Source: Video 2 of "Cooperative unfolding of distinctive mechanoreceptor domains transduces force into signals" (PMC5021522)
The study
The authors use a biomembrane force probe to pull on the receptor GPIbα of single human platelets through its ligand, the A1 domain of von Willebrand factor (VWF-A1), or through antibodies, while imaging calcium inside the same platelet.

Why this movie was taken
It illustrates the force-clamp mode, in which a platelet is repeatedly brought to a bead, held in contact (about 2 s), and retracted; if a bond is detected, retraction pauses at a set force until the bond breaks. Part I is a cartoon (12 fps): probe set-up (top), A1–GPIbα interaction (middle), force against time with cycle phases labelled (bottom). Part II is a real recording (25 fps) of two cycles: left pipette holding a red blood cell with the probe bead at its tip, right pipette holding the platelet. Brightfield is grey; the colour overlay is intraplatelet calcium (Fura-2, acquired at 1 fps and interpolated), rising from blue through green, yellow and orange to red. Clamp force, A1 variant and scale bar are not stated for this clip.

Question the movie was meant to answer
What happens mechanically in each contact cycle, and does platelet calcium change, and if so when and how?

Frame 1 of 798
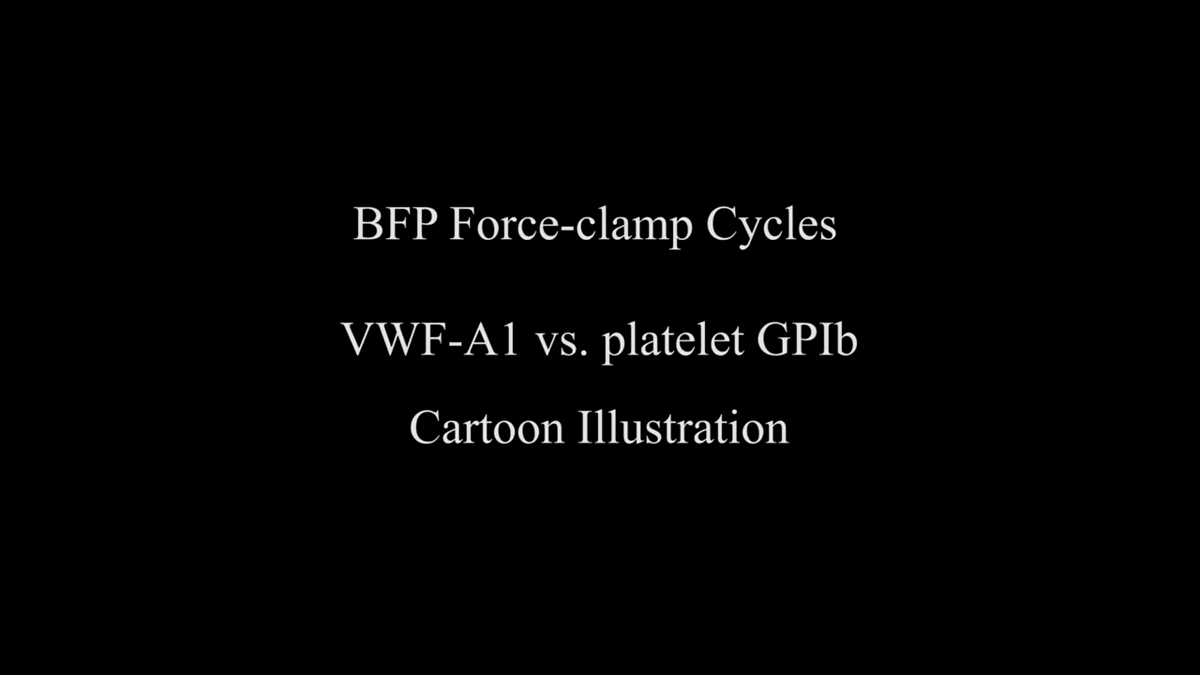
The system is a single human platelet and its adhesion receptor GPIbα, the ligand-binding chain of the GPIb-IX-V complex. In flowing blood, the A1 domain of von Willebrand factor immobilised on a damaged vessel wall is caught by GPIbα, and drag on the platelet then pulls on that bond. Other work shows that such bonds form and break quickly, that force changes how long they last, and that GPIbα has two domains which can unfold under load: the leucine-rich repeat domain that grips A1, and a juxtamembrane mechanosensitive domain (PMC8976409). Platelets can answer adhesion by raising cytosolic calcium, from internal stores and by entry across the membrane, which promotes integrin activation and secretion.

The experiment replaces blood flow with a controlled pull. A red blood cell held in a pipette acts as a soft spring, the bead at its tip presents A1, and the platelet is pressed to it, withdrawn and held at a set force until the bond breaks. Fura-2 in the platelet reports whether calcium follows, and whether it follows contact, loading, sustained force or rupture.

No platelet is in view yet: this title card announces a cartoon of A1 against GPIb, so the coming section will show the authors' model rather than evidence, and resting calcium cannot be judged.

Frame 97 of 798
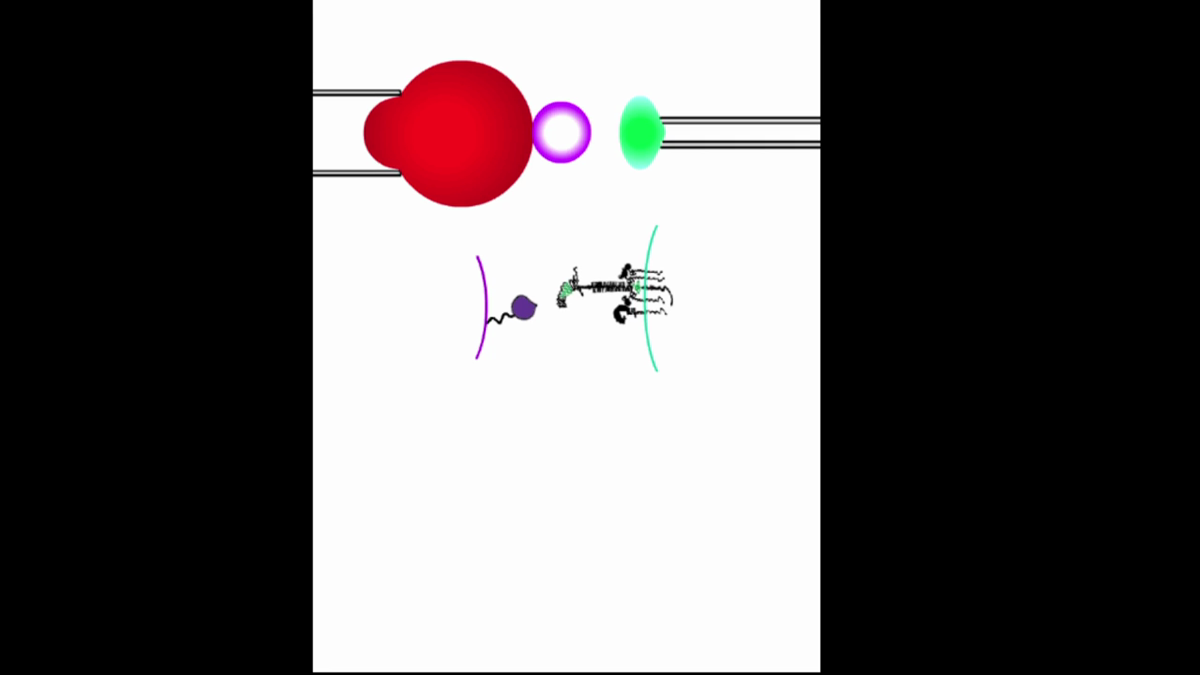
In the authors' model, the receptor and ligand start apart and unloaded: A1 hangs from the bead on a flexible tether, and GPIbα stands out from the platelet membrane with a gap between them. No force is plotted, so no cycle has begun.

GPIbα is drawn as a curved ligand-binding domain at the tip of a long stalk, probably the heavily glycosylated macroglycopeptide. It meets the membrane beside smaller subunits, presumably GPIbβ and GPIX, with short tails inside the cell. Two patches are picked out, one in the curved domain and one just outside the membrane, and these match the two force-sensitive domains. This layout matters because a pull on the tip must cross the leucine-rich repeats, the stalk and the juxtamembrane domain before it reaches the tails. In other work these tails bind filamin and 14-3-3ζ (PMC8976409).

The red cell is partly drawn into its pipette; this suction tensions its membrane and sets the stiffness of the spring. The platelet's fill here is only illustrative and does not report calcium.

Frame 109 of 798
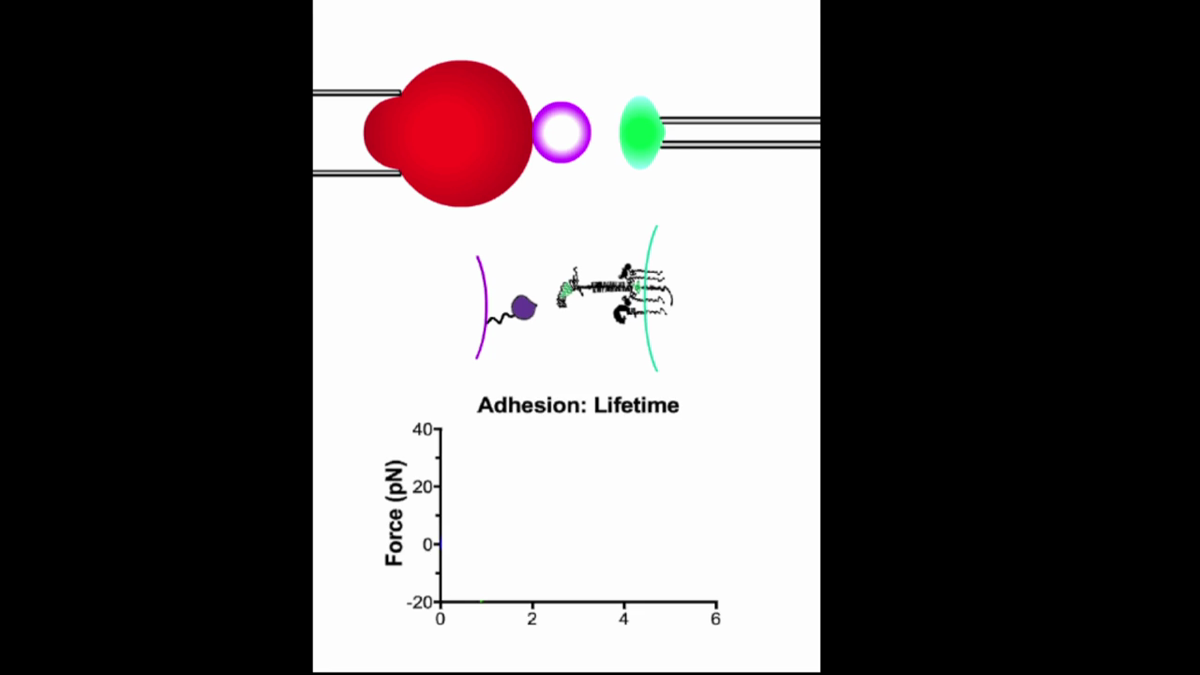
GPIbα and A1 are still unbound and unloaded: the gap between the bead and platelet has not changed, and force sits at zero as the cycle starts.

The heading "Adhesion: Lifetime" says that the modelled cycle will form a bond and hold it until it dissociates. Force below zero should mean the platelet pressing on the bead, and force above zero a pull on the bond. The scale, up to 40 pN, suits single-molecule events. In other work, A1–GPIbα bonds last longest at a few tens of piconewtons (catch-bond behaviour for wild-type A1), the juxtamembrane domain unfolds at 5–20 pN and the leucine-rich repeats at 10–25 pN (PMC8976409). The time axis, presumably in seconds, reaches 6, long enough for the roughly 2 s contact plus a sustained pull, the period in which a platelet could convert force into a calcium signal.

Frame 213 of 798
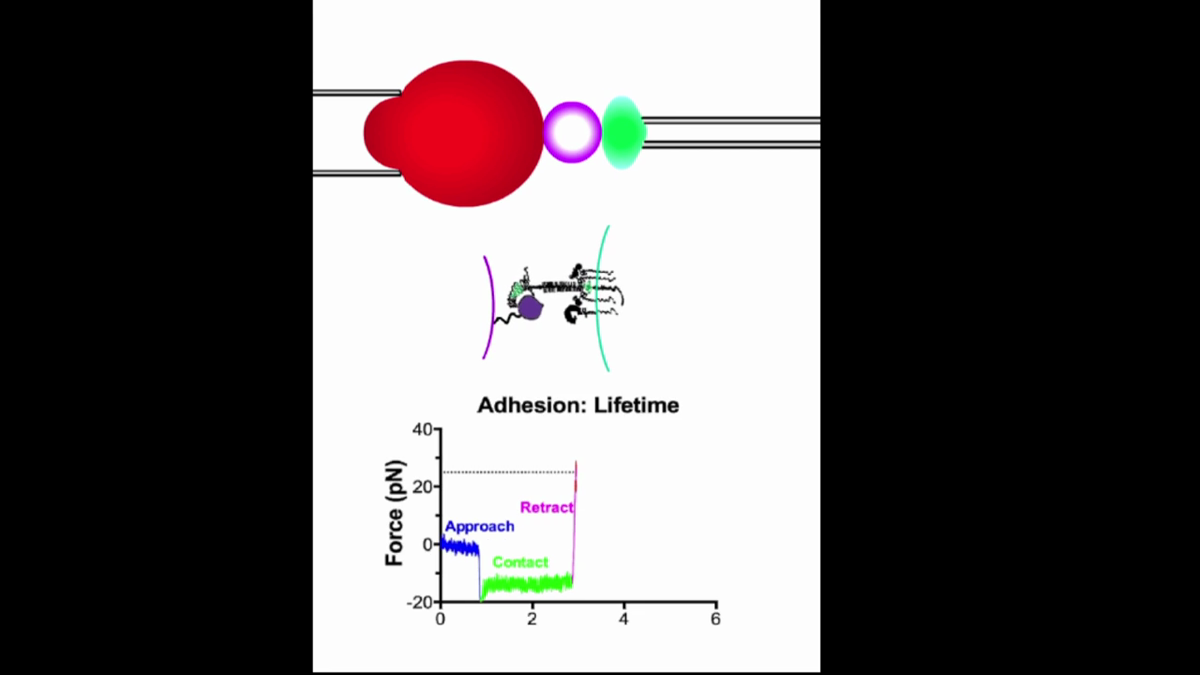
In the model, GPIbα has now captured A1 and the bond carries a pull. The platelet approaches at near-zero force, then presses on the bead, dipping to about −20 pN and settling near −14 pN for about 2 s. This supports reading negative force as compression. During contact A1 sits in the concave face of GPIbα's ligand-binding domain, giving the pair time to bind by chance; the compression itself does not load the bond.

As the platelet withdraws, A1 stays bound, and the bead follows and stretches the red cell along the axis. Force climbs within about 0.1 s through zero to just above the dotted line near 25 pN, presumably the clamp set point. An unbound platelet would have returned the force only to zero.

The same load should act on the leucine-rich repeats that grip A1 and pass through GPIbα's stalk to the juxtamembrane domain, but neither is drawn unfolding so far. The platelet's unchanged fill says nothing about calcium.

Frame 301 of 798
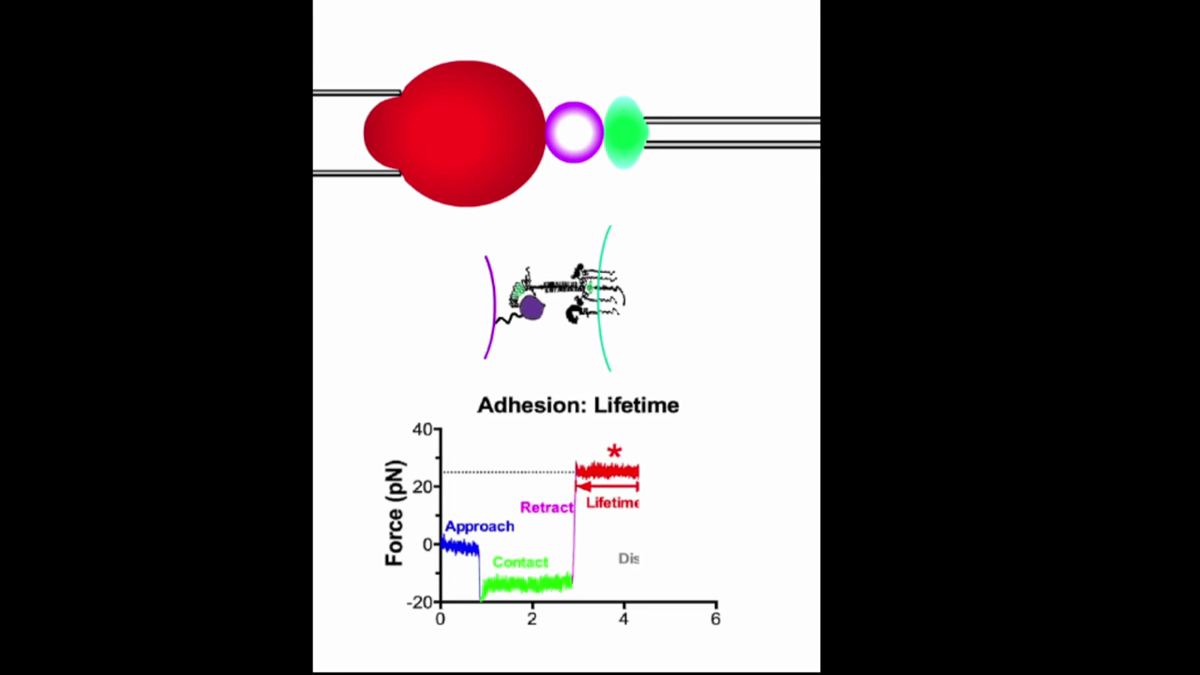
The A1–GPIbα bond now carries a sustained pull of about 25 pN, which confirms the dotted line as the clamp set point. After a brief overshoot the force stays level from about 2.95 to 4.3 s, with only small fluctuations, and the drawn A1 remains seated in GPIbα's ligand-binding domain. The lifetime marker is still being drawn, so the bond has lasted about 1.35 s so far and has not yet let go, although the emerging "Dis…" label presumably announces dissociation.

Holding the force steady separates how long a receptor is pulled from how hard. That matters if GPIbα signals while loaded: a longer-lived bond gives its two force-sensitive domains more time to unfold and the tails more time to engage their partners. The cartoon draws no unfolding, and the trace shows no distinct drop that would suggest it. The asterisk over this phase is unexplained, and platelet calcium still cannot be judged.

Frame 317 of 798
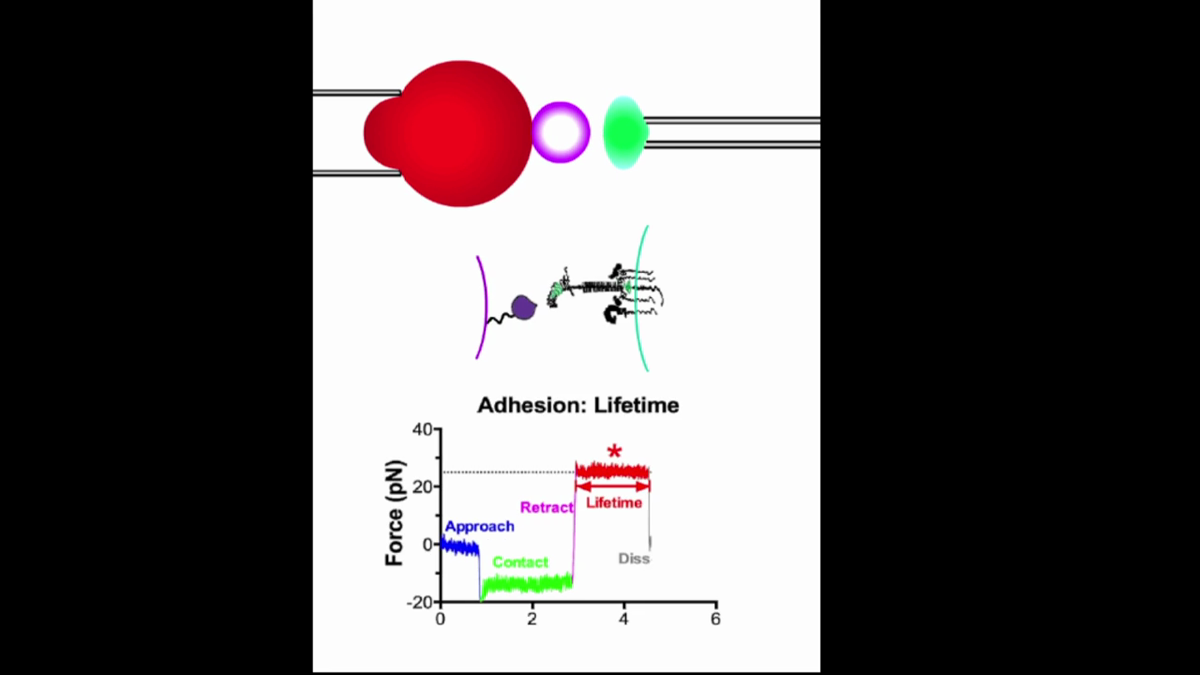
The modelled A1–GPIbα bond has now dissociated, and the receptor is unloaded. Force falls from about 25 pN to about zero in one near-vertical step at roughly 4.55 s. The stretched red cell recoils and carries the bead back, while the platelet stays where it was held. A1 remains on its tether and GPIbα on the platelet, so the break is drawn at the binding interface, not as loss of the tether or extraction of the receptor. A single drop fits one bond; several bonds would more likely have let go in steps.

The pull lasted about 1.6 s, and the lifetime marker now closes at the drop. In general, such dissociation is random, so lifetimes vary between cycles even at one force.

GPIbα is drawn with the same shape bound and free, so no unfolding is shown. Unloading would let any unfolded domain refold, but a calcium response could outlast the bond. The cartoon does not address this.

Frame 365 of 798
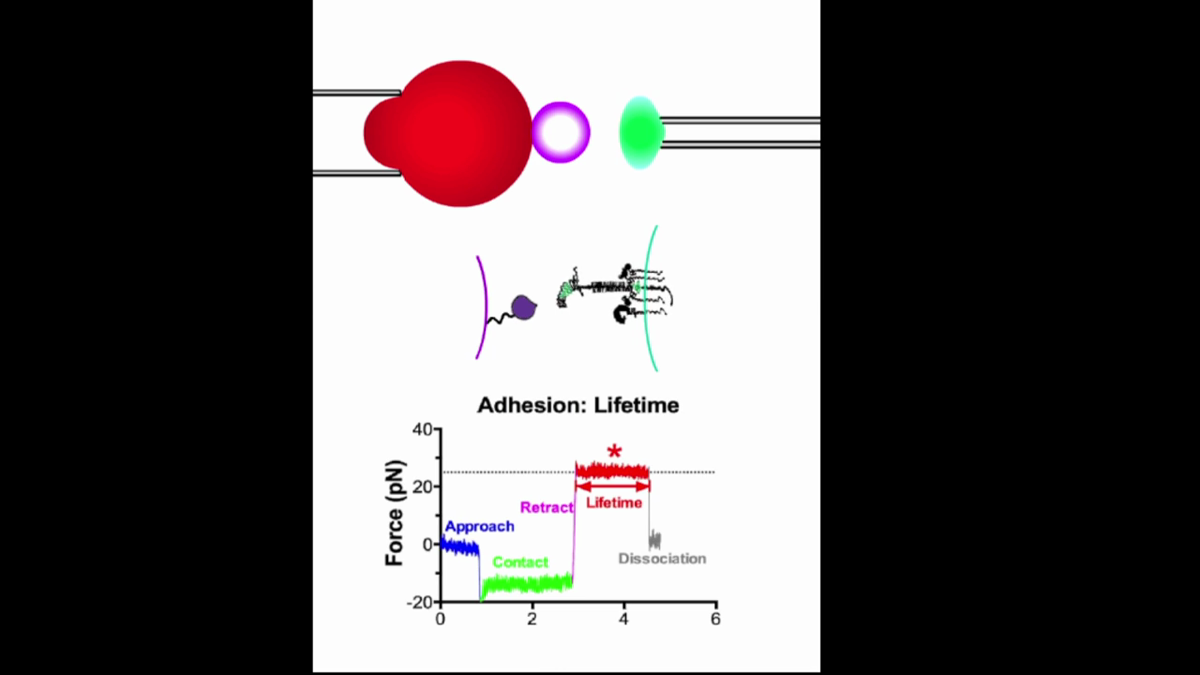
The platelet and bead are now fully separated, ending the modelled cycle with GPIbα free to meet A1 again. After rupture the platelet pauses briefly, then its pipette draws it farther away, while the bead and red cell do not follow. This strengthens the reading of a clean, complete break: a second bond or a pulled-out membrane tether would probably have dragged the bead along. The plotted force hovers around zero until about 4.8 s and stops before this withdrawal, so the still bead is the evidence for separation during it.

GPIbα moves with its membrane as one unit, unchanged in shape, so the model still shows no unfolding. Resetting matters because a platelet tested repeatedly experiences intermittent pulls of varying duration. If calcium signalling keeps a memory of loading, those pulls could add up across cycles, but that is a guess; only the real recording can show whether calcium changes.

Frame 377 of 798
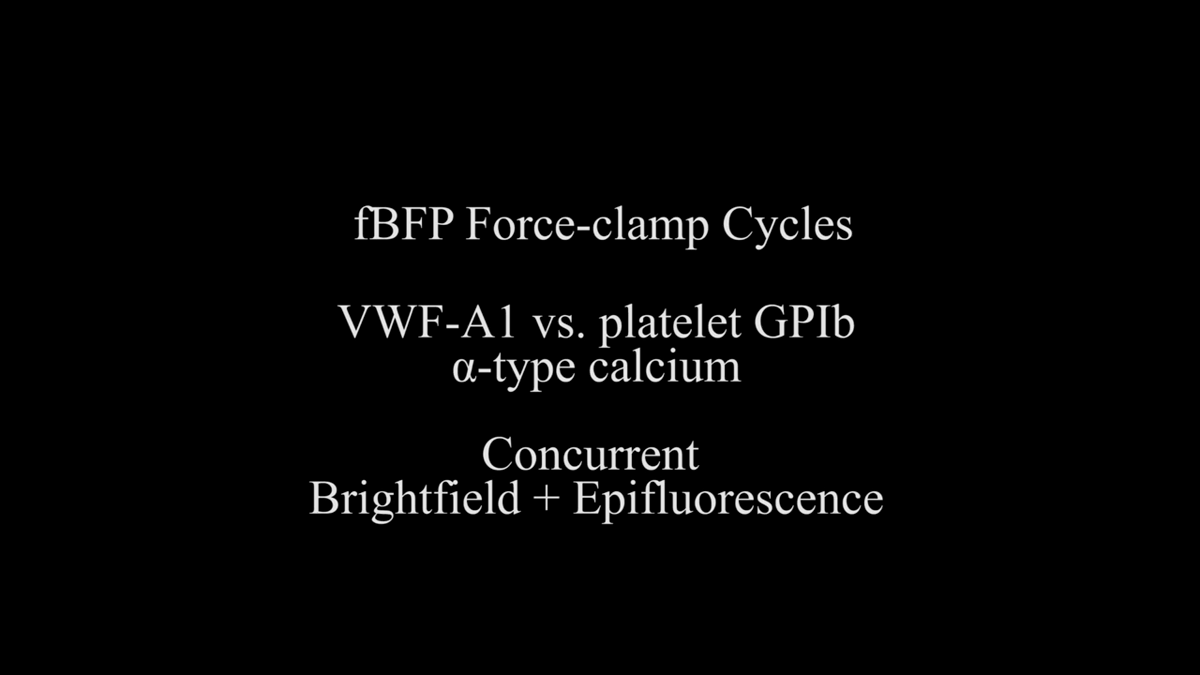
No platelet is in view yet: the authors' model has ended, and this card introduces the real recording of A1 pulling on GPIb, so resting calcium still cannot be judged. The card calls the coming response "α-type calcium", which probably names a class of response rather than the receptor's α chain. From related work on this system, I take α-type to mean a quiet latent period, then a high spike that decays quickly, as opposed to weaker or more gradual changes. A spike of that kind would fit rapid release from internal stores, perhaps with entry across the membrane. The platelet was therefore probably chosen because it responded, so it cannot tell us how often platelets do.

Recording brightfield and fluorescence together lets calcium be set against contact, pull and rupture in one cell. With Fura-2 sampled once per second, however, onset is uncertain by about a second, comparable to the modelled 1.6 s bond.

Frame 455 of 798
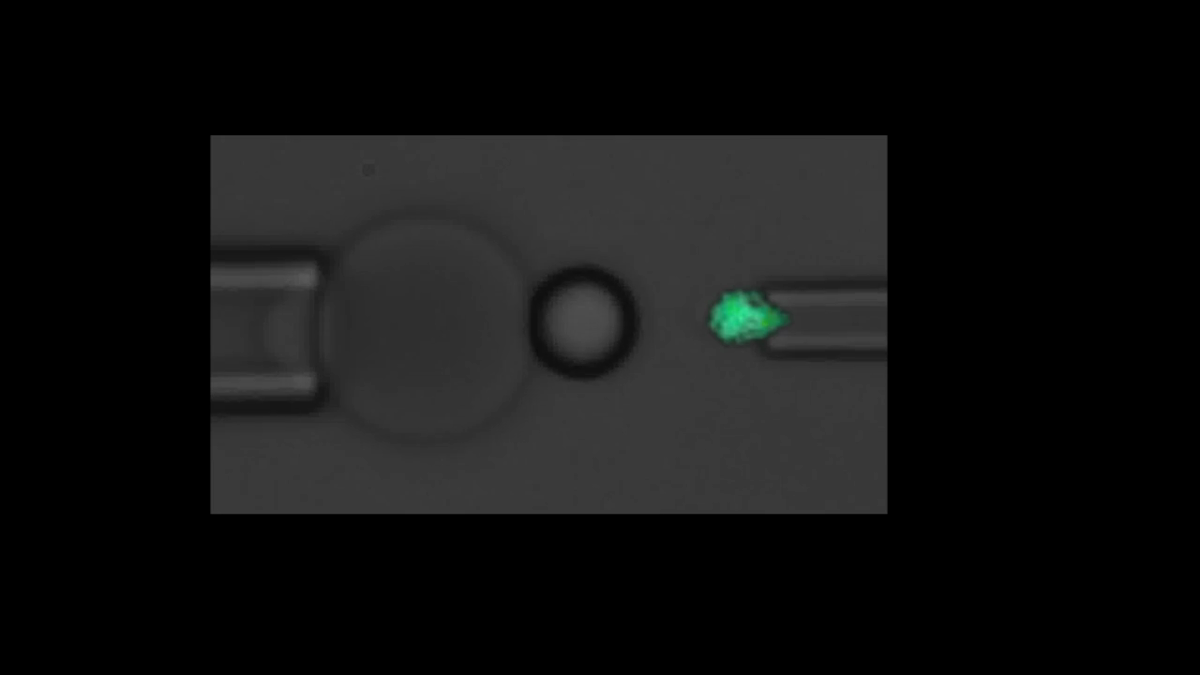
The real platelet is now in view, separated from the A1 bead, so its GPIbα carries no load from the probe. Its Fura-2 signal sits in the lower-middle part of the calcium scale and is fairly even across the body, which gives the reference for this clip. It may be a resting level, kept low by pumps that return calcium to the stores or expel it, but earlier pulls could have occurred before the clip begins, and the overlay gives no absolute concentration.

A slightly higher patch lies where suction draws the platelet into its pipette, away from the A1-facing side. With so little cell thickness there, this is more likely ratio noise than a local calcium source, though suction stress cannot be excluded. The platelet is compact, with no obvious filopodia, so it shows no sign of strong activation.

The red cell is rounded, with a short tongue in its pipette, and the bead rests at its apex, matching the modelled spring before contact.

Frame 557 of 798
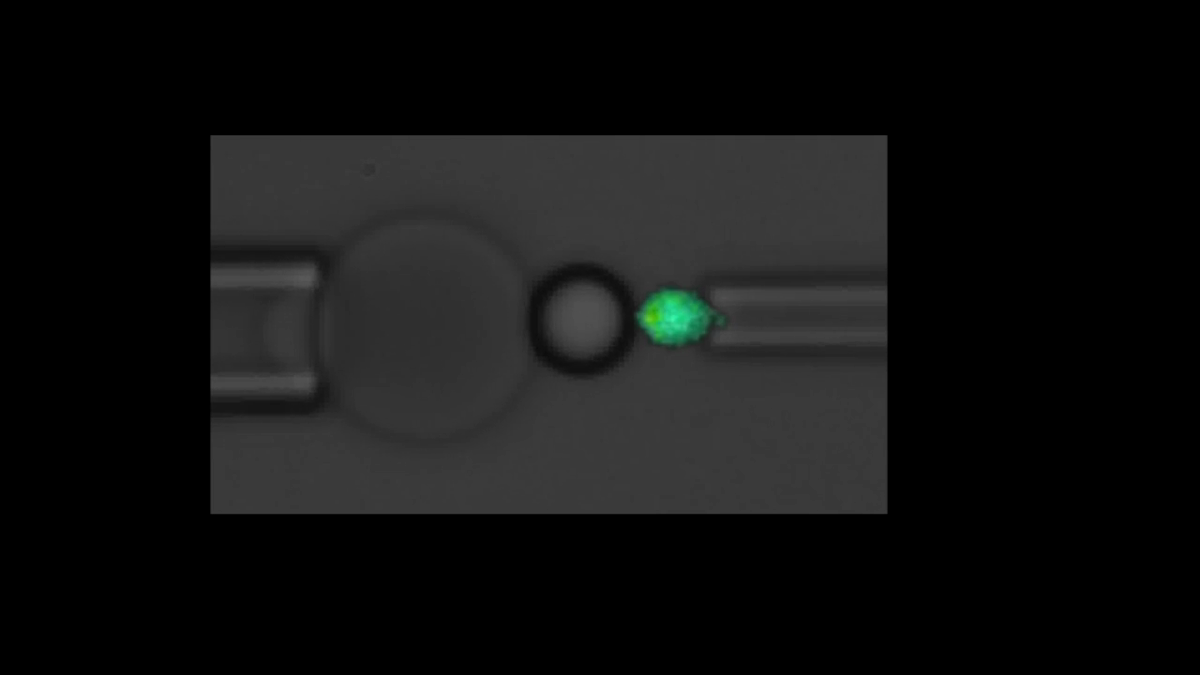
The platelet completes a first touch that leaves no detectable bond and presses on the A1 bead again, giving its GPIbα a second chance to bind, while its overall calcium stays near the starting level. The first contact lasts about 1.1 s of playback. It is real contact: the platelet meets the bead off-axis and pushes it sideways by about 5% of the bead's diameter, and the bead slides back when the platelet leaves. A bond would have dragged the bead past its resting place toward the platelet, as in the paper's companion force-ramp clip just before rupture. Here the bead only returns to rest, so this cycle probably ended without adhesion, although a very brief bond could be missed.

The Fura-2 signal rises slightly in a patch on the bead-facing side. It appears while the platelet still hangs back between contacts, about a second after the first withdrawal and shortly before the second approach, so neither contact nor pulling was acting when it appeared. It could be a small local release left over from the first touch, or ratio noise; one-second sampling blurs its timing. The earlier patch at the pipette has faded, which favours noise there.

